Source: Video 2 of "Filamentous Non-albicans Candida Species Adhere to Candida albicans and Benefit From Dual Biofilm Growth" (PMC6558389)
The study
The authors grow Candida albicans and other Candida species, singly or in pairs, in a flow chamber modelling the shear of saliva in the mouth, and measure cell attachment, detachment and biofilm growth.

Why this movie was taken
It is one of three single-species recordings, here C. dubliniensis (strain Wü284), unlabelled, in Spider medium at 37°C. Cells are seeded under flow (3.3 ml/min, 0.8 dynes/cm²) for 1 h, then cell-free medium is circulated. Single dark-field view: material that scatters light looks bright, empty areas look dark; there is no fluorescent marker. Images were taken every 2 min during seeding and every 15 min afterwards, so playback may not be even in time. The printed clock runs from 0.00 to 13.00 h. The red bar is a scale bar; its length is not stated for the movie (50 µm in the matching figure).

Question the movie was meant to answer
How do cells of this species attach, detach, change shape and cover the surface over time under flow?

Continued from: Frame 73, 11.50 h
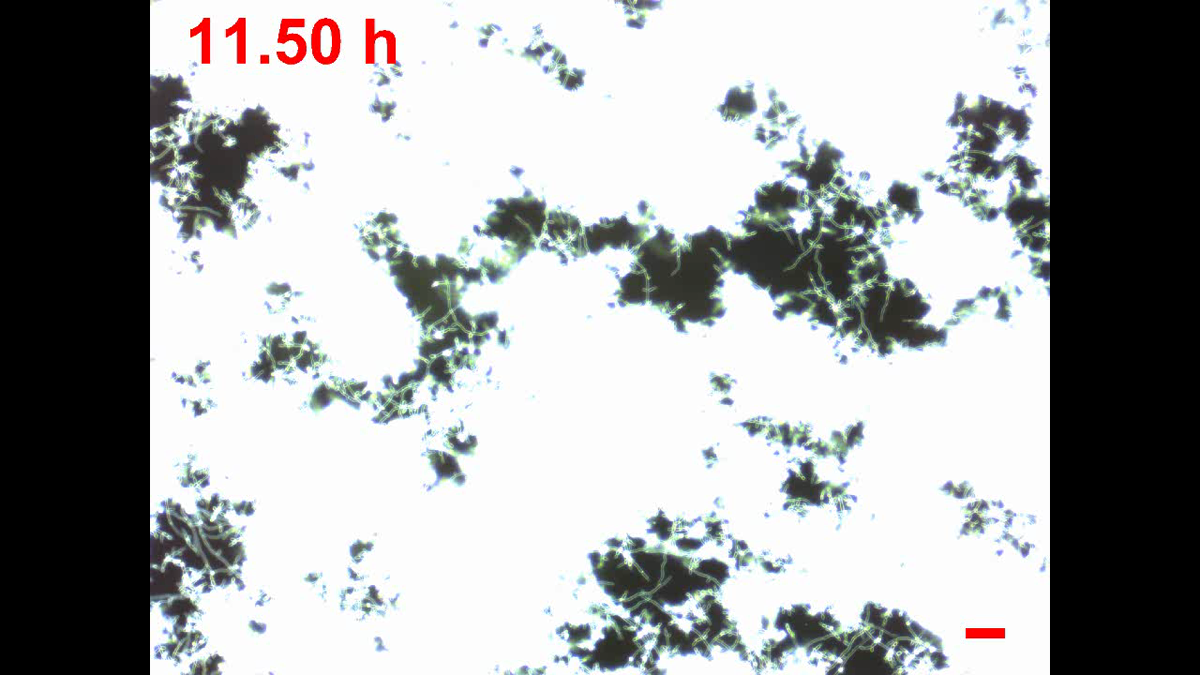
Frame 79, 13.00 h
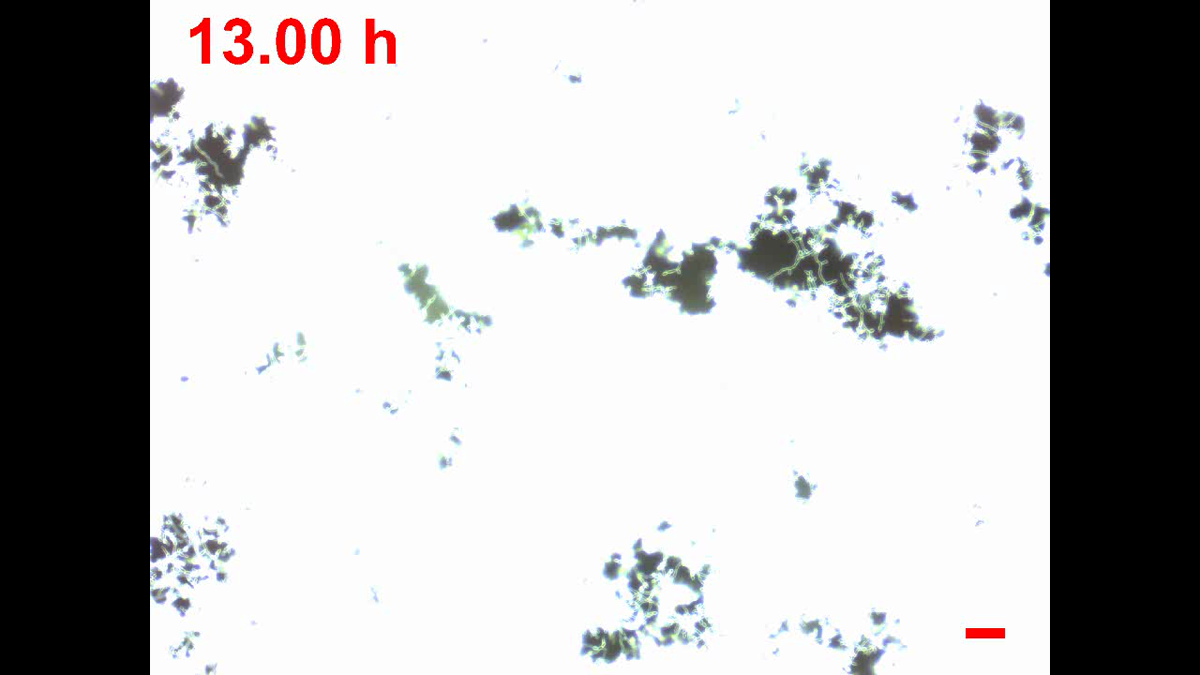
The attached biofilm nears confluence as lateral growth fills the last gaps, taking bright coverage from about 85% of the field to about 97% at the same brightness cut-off. Defocus from 11.75 to 12.00 h briefly hid most gaps. They return in the same places and already smaller, so this was not a burst of growth followed by loss; from 12.25 h filling is gradual, about one point of the field per 15 min.

Gaps crossed by hyphae fill from within as well as from their margins. Long stems there become obscured by short side cells, breaking the openings into small pockets, and one gap fills first at its centre, leaving a ring of open surface. The largest hypha-poor gaps shrink but stay more open, so resident hyphae probably act as founders and scaffolds for lateral yeast.

One gap beside the central mass greys and blurs while nearby gaps stay sharp, probably because biomass overhangs it or scatters light into it. Coverage therefore remains an upper estimate of attachment, and saturation hides thickness. No full-thickness patch detaches, so net growth still outpaces visible loss under shear.

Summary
Candida dubliniensis* colonises the surface by capture under flow, then by hyphal growth, then by multiplying along those hyphae. From about eight scatterers at 0.00 h, attached yeast, budding pairs and clumps reach about 50 sites by 0.57 h. Short projections lengthen into germ tubes by 0.90 h. A last burst of at least eleven sites and a large clump lands between 1.25 and 1.50 h; then arrivals nearly stop. By 2.75 h most cells carry narrow filaments, probably true hyphae, growing steadily at roughly 0.4 scale-bar lengths per hour. After about 3.50 h side cells and branches appear on the older stems, so each founder gains many growth sites while its tips keep a similar pace. A few short cells settle by 5.25 h, and pulses at 5.75, 6.25 and especially 7.00 h bring more, including onto the central bare band; they are probably daughters shed upstream. Colonies merge into a patchy biofilm by 9.00 h, and the surviving gaps fill from margins and resident hyphae until only small pockets remain at 13.00 h. The recording runs on to 17.50 h, when the field is almost entirely saturated. Shear removes or shifts a few small units, but growth outpaces visible loss.

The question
The movie answers this partly: clearly for shape and the course of colonisation, less so for detachment and true coverage. Cells attach mostly during seeding (0.00-0.57 h, slower to 1.25 h, then the burst by 1.50 h), singly and as clumps. They change from compact yeast to filaments (0.90-2.75 h), then to hyphae crowded with short side cells (5.25-9.00 h). Bright coverage rises from two-fifths to half of the field at 9.00 h, depending on the brightness cut-off, to about 97% at 13.00 h, an upper estimate because saturation and overhang hide bare surface. Only occasional small losses are seen: two end cells between 1.75 and 2.00 h, a small late arrival between 3.50 and 3.75 h and a filamented founder between 5.00 and 5.25 h. Some displaced units are probably recaptured nearby, as between 1.25 and 1.50 h and between 7.75 and 8.00 h. No full-thickness sloughing appears. Shedding from upper layers and detachment rates cannot be measured here, and one field gives no replication.

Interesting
First, most cells filament within about an hour, although this species often filaments less readily, in a nutrient-dependent way, and lacks Als3 (PMC3166774). *C. albicans* in the matching recording also carries germ tubes by 1.00 h. Another hypha-associated adhesin, or simply a larger contact area, may hold the cells. I am confident of the filamentation, not of the mechanism. Wall staining would check for true hyphae, and adhesin deletions with stepped shear would test the hold.

Second, side cells appear only after a delay and mostly on older stems, while exposed tips keep their pace. Subapical compartments may re-enter the cell cycle and bud yeast as they age or as the medium changes. The delay is clear; the cause and cell type are not. Septal and nuclear markers, with fresh medium replacing recirculated medium, would separate these.

Third, short cells reach bare surface hours after seeding, in pulses rather than steadily, and one loosened group is probably caught again on a hyphal tip. The biofilm may disperse yeast that recolonise downstream, as reported for *C. albicans* in a similar flow chamber (PMC5715965). Arrival is clear and the source a moderate-confidence guess; the pulses could reflect shedding or flow disturbances. Effluent counts, a flow-rate log, a single-pass circuit or photoconverted biofilm cells would test it.

